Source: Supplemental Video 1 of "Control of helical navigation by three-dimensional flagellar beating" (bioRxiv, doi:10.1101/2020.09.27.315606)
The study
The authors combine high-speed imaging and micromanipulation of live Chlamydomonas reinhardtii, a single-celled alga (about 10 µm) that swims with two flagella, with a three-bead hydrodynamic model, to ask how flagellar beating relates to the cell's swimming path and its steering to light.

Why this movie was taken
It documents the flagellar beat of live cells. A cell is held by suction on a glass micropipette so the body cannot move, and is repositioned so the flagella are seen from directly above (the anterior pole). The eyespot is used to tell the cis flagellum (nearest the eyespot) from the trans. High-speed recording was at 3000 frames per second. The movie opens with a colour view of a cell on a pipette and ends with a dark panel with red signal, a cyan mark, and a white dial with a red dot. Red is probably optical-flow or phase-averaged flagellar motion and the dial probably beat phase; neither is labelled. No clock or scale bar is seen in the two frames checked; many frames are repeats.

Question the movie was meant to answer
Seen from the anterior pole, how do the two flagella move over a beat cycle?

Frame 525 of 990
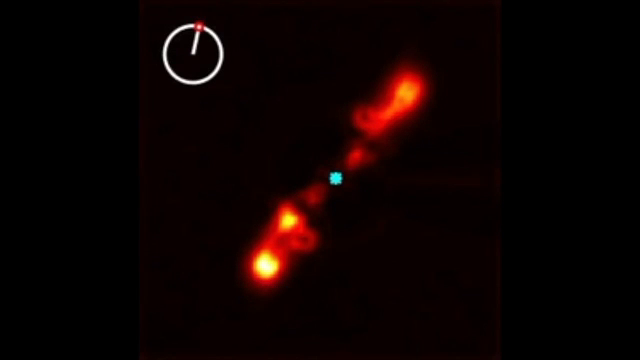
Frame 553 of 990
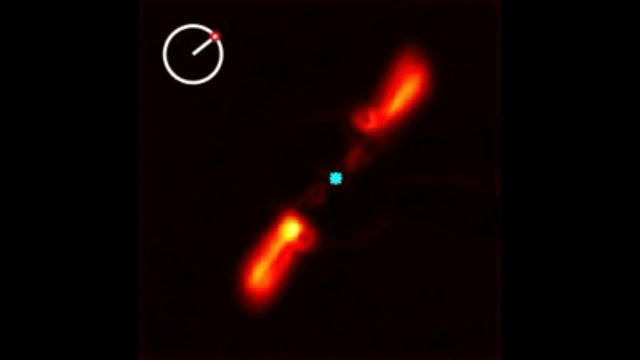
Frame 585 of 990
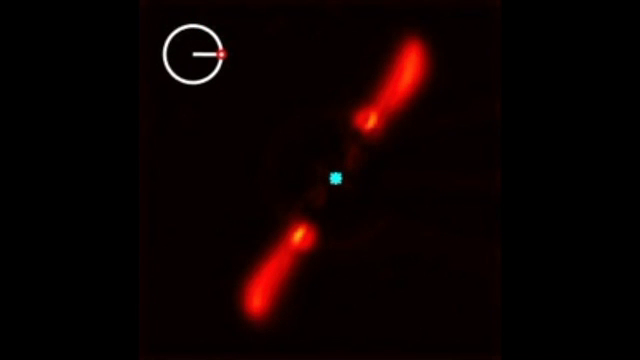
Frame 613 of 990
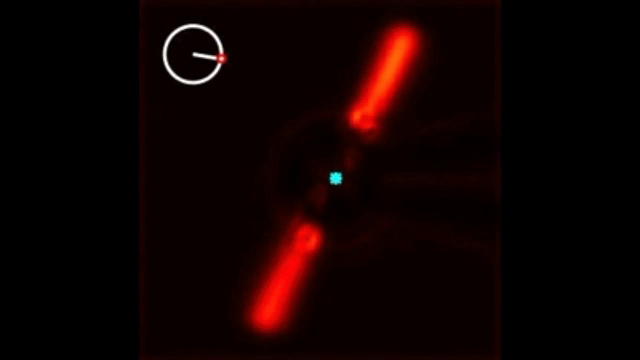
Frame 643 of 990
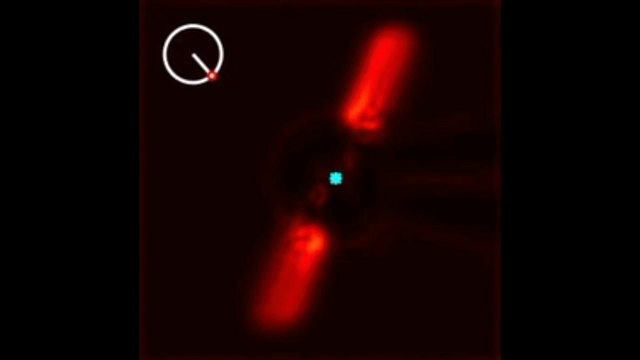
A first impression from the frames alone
The 'hooked' ring beside each flagellum sits where the folded flagellum was parked, so it may be a ghost and not a bend. The rings beside the shafts (frames 512-553, 803-830) lie about 5.5 µm from the central mark. By my measurement this is the same place, within about 2 pixels, as the compact edge spots at frames 724-750, on both sides. The rings stay fixed while the shafts turn. Fainter basal rings (frames 645-671) also sit close to the basal spots of frames 763-803. A flagellum parked at one place for about 5 ms of a 16 ms beat would leave a residue there if the signal is a difference from the time average. That processing is my guess, because the signal is unlabelled. If it is right, the offset hook used in earlier notes to argue for a twisted, looped shape is weak evidence. The shaft's own angular sweep, also seen in the raw recording, is unaffected. The alternative is a real segment of flagellum that stays at that point and acts as a pivot.

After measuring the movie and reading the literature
Ring beside each flagellum is probably an after-image
In the one cell tested, the small ring beside each beating flagellum in the early panels of this averaged movie is probably not a bend in the flagellum but an after-image, left where the folded flagellum rests each beat when a moving average is subtracted from the video.

During the recovery stroke a Chlamydomonas flagellum folds against the cell, and from the anterior pole it appears as a dark spot at the cell edge. Here it stays about 3-3.5 ms of a 16 ms beat. The first reader saw that the ring beside the extending flagellum in the averaged panels sits at this same place, and suspected an after-image.

Limits first. I tested one cell, two flagella and five beats of compressed, half-rate raw video. The authors' averaging window and flow settings are not given, and no other focal plane exists. My rebuilt ring is weaker than the printed one, and no single window reproduces it through all early panels.

The coincidence is real at 2 of 2 flagella: ring holes and parked-spot centroids agree within about 0.45 µm, looser than the claimed 2 pixels. The supplement, read early in this work, states moving-average subtraction followed by Horn-Schunck optical flow, so the guess about processing was right in kind.

In the raw frames, subtracting the time average leaves a bright residue at both sites in 5 of 5 beats (+5 to +9.5 grey), against -0.13 at 23 flagellum-free sites. Pasting the parked spot onto empty halo produced a hollow flow ring after the spot had gone, strongest with a half-beat window (0.85 against 0.02 without a spot at phase 3) and faint with the full mean; a median background gave none. Erasing the parked phases from the real frames lowered later flow at the sites in 46 of 50 early and 48 of 50 late tests (2 flagella x 5 beats x 5 windows, not independent). The fall was 1.6-5.4 fold early and 1.2-3.7 fold late; a sham erasure changed nothing.

So it is seen that the parked spot, through moving-average subtraction, leaves a flow ring at this place. It is inferred that this is the main cause of the printed rings: about 85% for panels 811 and 541, about 70% for 571-601, where shaft base and phase blur may add. A real pivot segment keeps about 5%. The claim that the basal rings are ghosts is not supported, because changing the background does not alter them.

The paper's beat-plane sweep survives: 15.5-18.0 degrees across backgrounds, and masking the rings moves the early-panel angle by less than one degree. Fig. 2e prints the rings; similar hooks look present in 3 of 5 other cells by eye, untested. The text does not comment on them. Ghosts of this class are known in background subtraction (PMC7472150). The practical lesson is small: do not use the side hook in these panels as evidence of a bend or loop.

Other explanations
A. Real flagellar segment staying at the site as a pivot (about 5%). Against: erasing only the parked phases lowers the later ring; raw residual is bright where the flagellum was dark. For: raw halo contrast cannot exclude a faint segment (profile test uninformative); the cis site is beside the bright pipette junction; one focal plane; the rebuild is weaker than the print.
B. Phase blur: parked beats leaking into neighbouring bins (about 10% as main cause for 811 and 541, lower later). For: each panel spans about 1.6 ms, and it could supply missing strength. Against: the dark spot is gone by phase 3-4 in the 5 beats, and the published ring is hollow. Not tested on the authors' binning.
C. Shaft-base flow or defocus halo. For: it clearly contributes in 601-691, where the shaft base crosses the site, and contaminated my ring-centred cis measure. Against as sole cause: ring fixed while the shaft turns, and reduced by erasing the parked phase.
D. Compression or display. Against: same rings in printed Fig. 2e.
BASAL RINGS as ghosts: not supported. Changing the moving window or using a parked-phase-free background leaves basal values at about 0.02-0.12 with no consistent change; values this low cannot separate residual flow from slight real motion.

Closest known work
Nearest for the effect: PMC7472150 (Xu et al. 2020, Sensors; opened by keyword). Same: a false object ('ghost') left where a formerly static object has moved away, as a general fault of background subtraction. Differs: surveillance video, sample-based models, no periodic flagellum, no optical flow. 
Nearest for the data: PMC7617974 (published version of the source; opened by keyword): same experiment and averaged waveforms; rings not discussed in the passages read. 
PMC3973360 (Wan et al. 2014; opened by keyword): pipette-held Chlamydomonas, flagella fitted as dark pixels on single frames, a different pipeline. 
LEFT AS NEW: only that this known fault probably accounts for the side ring in these particular panels.

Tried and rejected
Measurements that went against the reading or failed:
1. Strength: per-beat rebuilt ring 0.02-0.17 of maximum against 0.20-0.30 printed in 811-601.
2. Late phases: at 12 samples real and erased hardly differ (1.2 fold; at cis phase 7, 0.03 real against 0.04 erased). Longer windows last longer but are fainter early.
3. Full-length mean: only 0.03-0.09 at the sites.
4. Trans early test failed in 1 of 5 beats at 12, 16 and 20 samples; cis early in 1 of 5 at 20; cis late in 1 of 5 at 12 and at full mean.
5. Halo azimuth profile uninformative: empty halo varies -7.5 to +12 grey, trans site +6.6 at phase 8, cis spoiled by the pipette.
6. Ring-centred index for cis unchanged by erasure (0.14-0.16 erased against 0.13-0.25; shaft base contaminates it); replaced by outer-side sites, a choice made after seeing this.
7. Whole-panel match barely distinguishes backgrounds: mean r 0.84-0.88 for moving or full means against 0.863 parked-phase-free, so panel correlation is no evidence for the ghost. Plain difference images fit less well (0.74-0.81).
8. Median background leaves about 3 grey at the real sites. The parked-phase-free background is built from extended frames, so cannot exclude an always-present object.
9. Basal-ring ghost: not found.
Beat plane: range 15.5-17.9 deg with averaging windows, 16.6-18.0 parked-phase-free; single phases differ by up to about 3 deg (parked phase 22); masking rings in 541-631 and 811 moves alpha at most 0.8 deg.

